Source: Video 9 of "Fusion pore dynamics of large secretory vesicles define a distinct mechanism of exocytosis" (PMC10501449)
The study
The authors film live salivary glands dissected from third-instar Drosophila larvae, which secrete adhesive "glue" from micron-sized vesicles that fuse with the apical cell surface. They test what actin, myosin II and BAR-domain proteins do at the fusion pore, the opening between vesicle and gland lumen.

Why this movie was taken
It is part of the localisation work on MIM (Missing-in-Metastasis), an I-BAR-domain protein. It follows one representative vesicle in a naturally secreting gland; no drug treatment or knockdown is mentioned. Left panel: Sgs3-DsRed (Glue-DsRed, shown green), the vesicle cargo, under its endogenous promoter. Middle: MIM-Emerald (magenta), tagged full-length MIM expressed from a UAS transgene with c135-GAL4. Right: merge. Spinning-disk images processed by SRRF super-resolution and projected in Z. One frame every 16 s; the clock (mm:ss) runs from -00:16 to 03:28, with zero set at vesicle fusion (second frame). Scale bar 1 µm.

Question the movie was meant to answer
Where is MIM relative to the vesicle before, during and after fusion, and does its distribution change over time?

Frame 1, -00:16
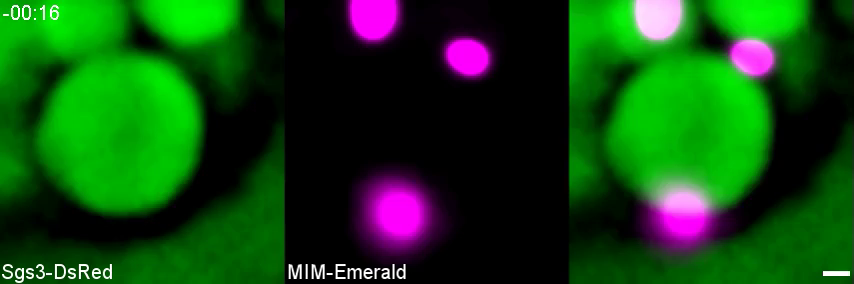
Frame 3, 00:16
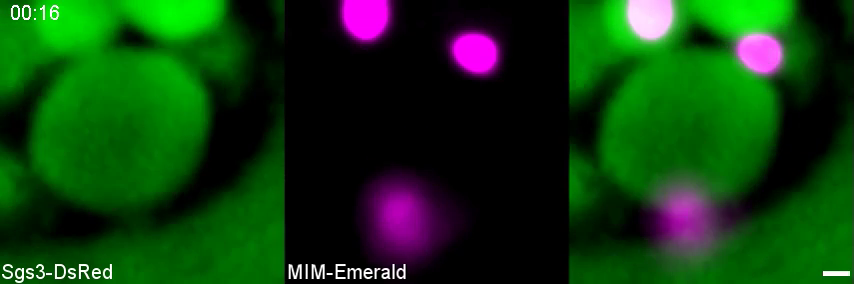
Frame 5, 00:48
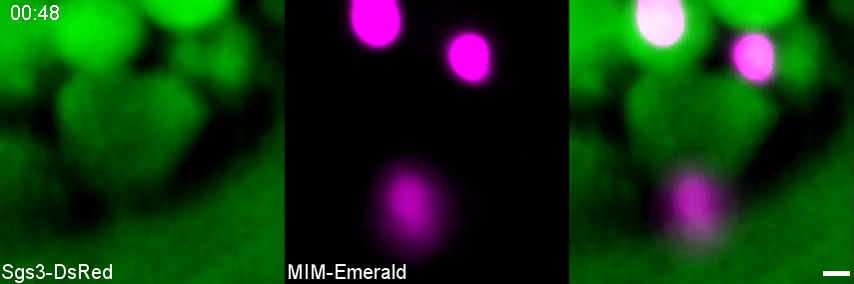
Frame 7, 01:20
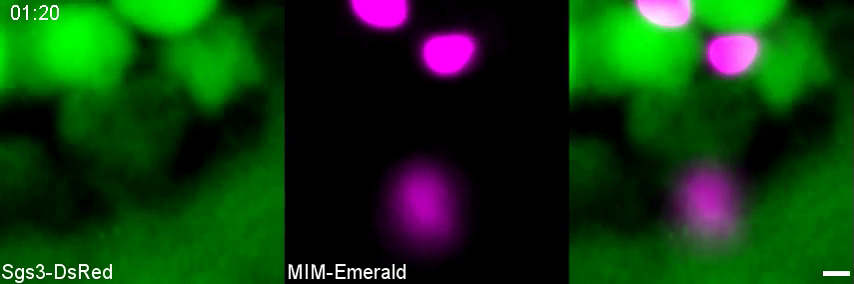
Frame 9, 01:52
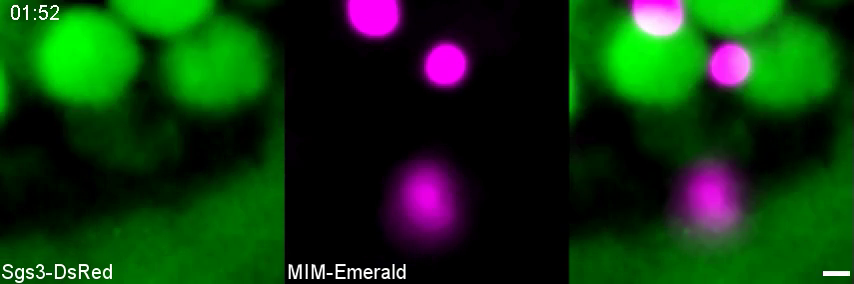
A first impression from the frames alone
A compact MIM focus sits at the future exit before fusion, then dims and spreads when cargo loss begins. Seen: at -00:16 MIM has an intense core at the pole where Sgs3 later leaves. At 00:00, when the vesicle swells and its Sgs3 first dims, the core drops sharply and its halo remains. The two other MIM bodies stay intense. Known: I-BAR proteins bind curved membrane and actin. Inference: MIM could sit on the docked membrane patch and disperse when the pore changes its curvature or lipids, so fusion would release MIM rather than first recruit it. A pre-existing apical cluster moving slightly in depth would look the same. Only one frame precedes fusion.

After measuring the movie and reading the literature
MIM spot precedes fusion, then dims briefly, reversibly
In the one fusion event filmed, a spot of the membrane-bending protein MIM already sits where the glue vesicle will open and then dims for about a minute before brightening again, but MIM spots in a movie without fusion dim as much, so this movie cannot show that fusion releases MIM.

The tests that would decide this claim cannot be run: there is one fusion event, one earlier frame with a clipped core, no depth data, and no second movie of MIM during fusion.

What is seen is a MIM spot already at the lumen-facing pole before the vesicle opens, which dims as the vesicle swells. Its integrated signal falls from at least 854k to 522k in three frames. Only 4-6% of the lost signal reappears in the surrounding rings, so visible spreading is slight, though the spot is broader relative to its peak. The signal then recovers unevenly and by frame 13 matches the start. That excludes bleaching as the main cause and lasting release, not temporary release.

The timing needs correcting. The first Sgs3 fall, to 0.77, is what swelling alone predicts (0.75-0.78). MIM dims with swelling, probably before much cargo is lost.

The two other bodies are clipped throughout and cannot serve as controls. In Video 8, without fusion, 3 of 4 distinct MIM clusters fall to 0.54 or less in three frames, against 0.61 for the apical spot; the fourth does not. So fusion is not required for a change this large. The control is imperfect: confocal, merged, cytoplasmic, and sensitive to threshold.

Evidence against my preferred reading came from the source's other figures. In Fig. 7E, MIM-mScarlet, with I-BAR-Emerald co-expressed, appears on one vesicle's rim at 00:36 and more strongly at 01:12, then as a patch at 03:18. Fig. S4C shows a vesicle rim with pore spots, and the Fig. 8 model draws a patch opening into a ring and closing again. Redistribution could therefore give the same dimming and recovery. I find no rim or ring here, but about 70% of the MIM panel is black, so a faint one would not show.

The main point is already published: MIM clusters sit at the fusion site beforehand and stay near the pore (Fig. 5). No intensity trace or dimming was found in the passages read. Clearing of F-actin and Swip-1 at these sites is known, so partial MIM release is plausible but untested.

I favour brightness variation of a retained cluster (about 60%), then redistribution along the pore or vesicle membrane (about 22%), then release and re-recruitment (about 13%). Unclipped, depth-integrated traces from many vesicles, compared with apical clusters that meet no fusing vesicle, would decide.

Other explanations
1. MIM redistributes from the focus to the widening pore rim or vesicle membrane (about 22%; raised after opening Figs 7 and 8). For: Fig. 7E, MIM-mScarlet (with I-BAR-Emerald co-expressed), one vesicle: by eye little on the rim at 00:00, a rim at 00:36, strong at 01:12, a patch at 03:18; Fig. S4C, a vesicle rim plus pore spots; the Fig. 8 model draws a patch opening to a ring and closing, which would give dimming then recovery. Against: no ring or rim in this movie, but that test is blind to dim signal because blacks are clipped, and no faint rim positive control exists here.
2. MIM leaves for cytoplasm and is re-recruited, the first reader's idea plus the recovery it missed (about 13%). For: timing; F-actin and Swip-1 clear at fusion sites. Against: one clipped earlier frame; non-fusing clusters dim equally; jagged course.
3. Bleaching as main cause (under 3%): contradicted by recovery.
Rest: other causes.

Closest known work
Nearest: PMC10501449 (source, opened): same pre-fusion focus; says MIM persists at the pore and appears on secreting vesicles; does not mention the dimming. Left as new: only a transient, reversible dimming in 1 event, cause unknown.
PMC10038153 (Swip-1, keyword passages opened): same gland; Swip-1 is apical, clears at the fusion point, then coats the vesicle. Differs: other protein, true clearing.
PMC4686765 (keyword passages opened): same gland; cortical F-actin clears at the fusion site, then coats the vesicle. Differs: actin, not MIM.
PMC12839969 (keyword passage only): MIM in fly embryos; passage returned did not concern MIM at secretory fusion.
PMC13452794, PMC6557626 (not opened; listings): other proteins at granule exocytosis sites.

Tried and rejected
Bleaching as main cause: rejected by recovery. Other two bodies as brightness controls: unusable, clipped. Cargo loss at 00:00: not needed, swelling dilution predicts the drop at three thresholds. Clipped scaling fit: scales 1.40, 1.60, 1.70 for frames 2-4, residuals 14-18 against 15 for frame 13; cannot separate dimming from blur. Rim and ring search: nothing, but uninformative for faint signal. Figure-to-movie clock matching: ambiguous. Corrected on review: I first called the interpretation 'not supported' and gave redistribution about 10%; Fig. 7E and the black clipping make that too firm.

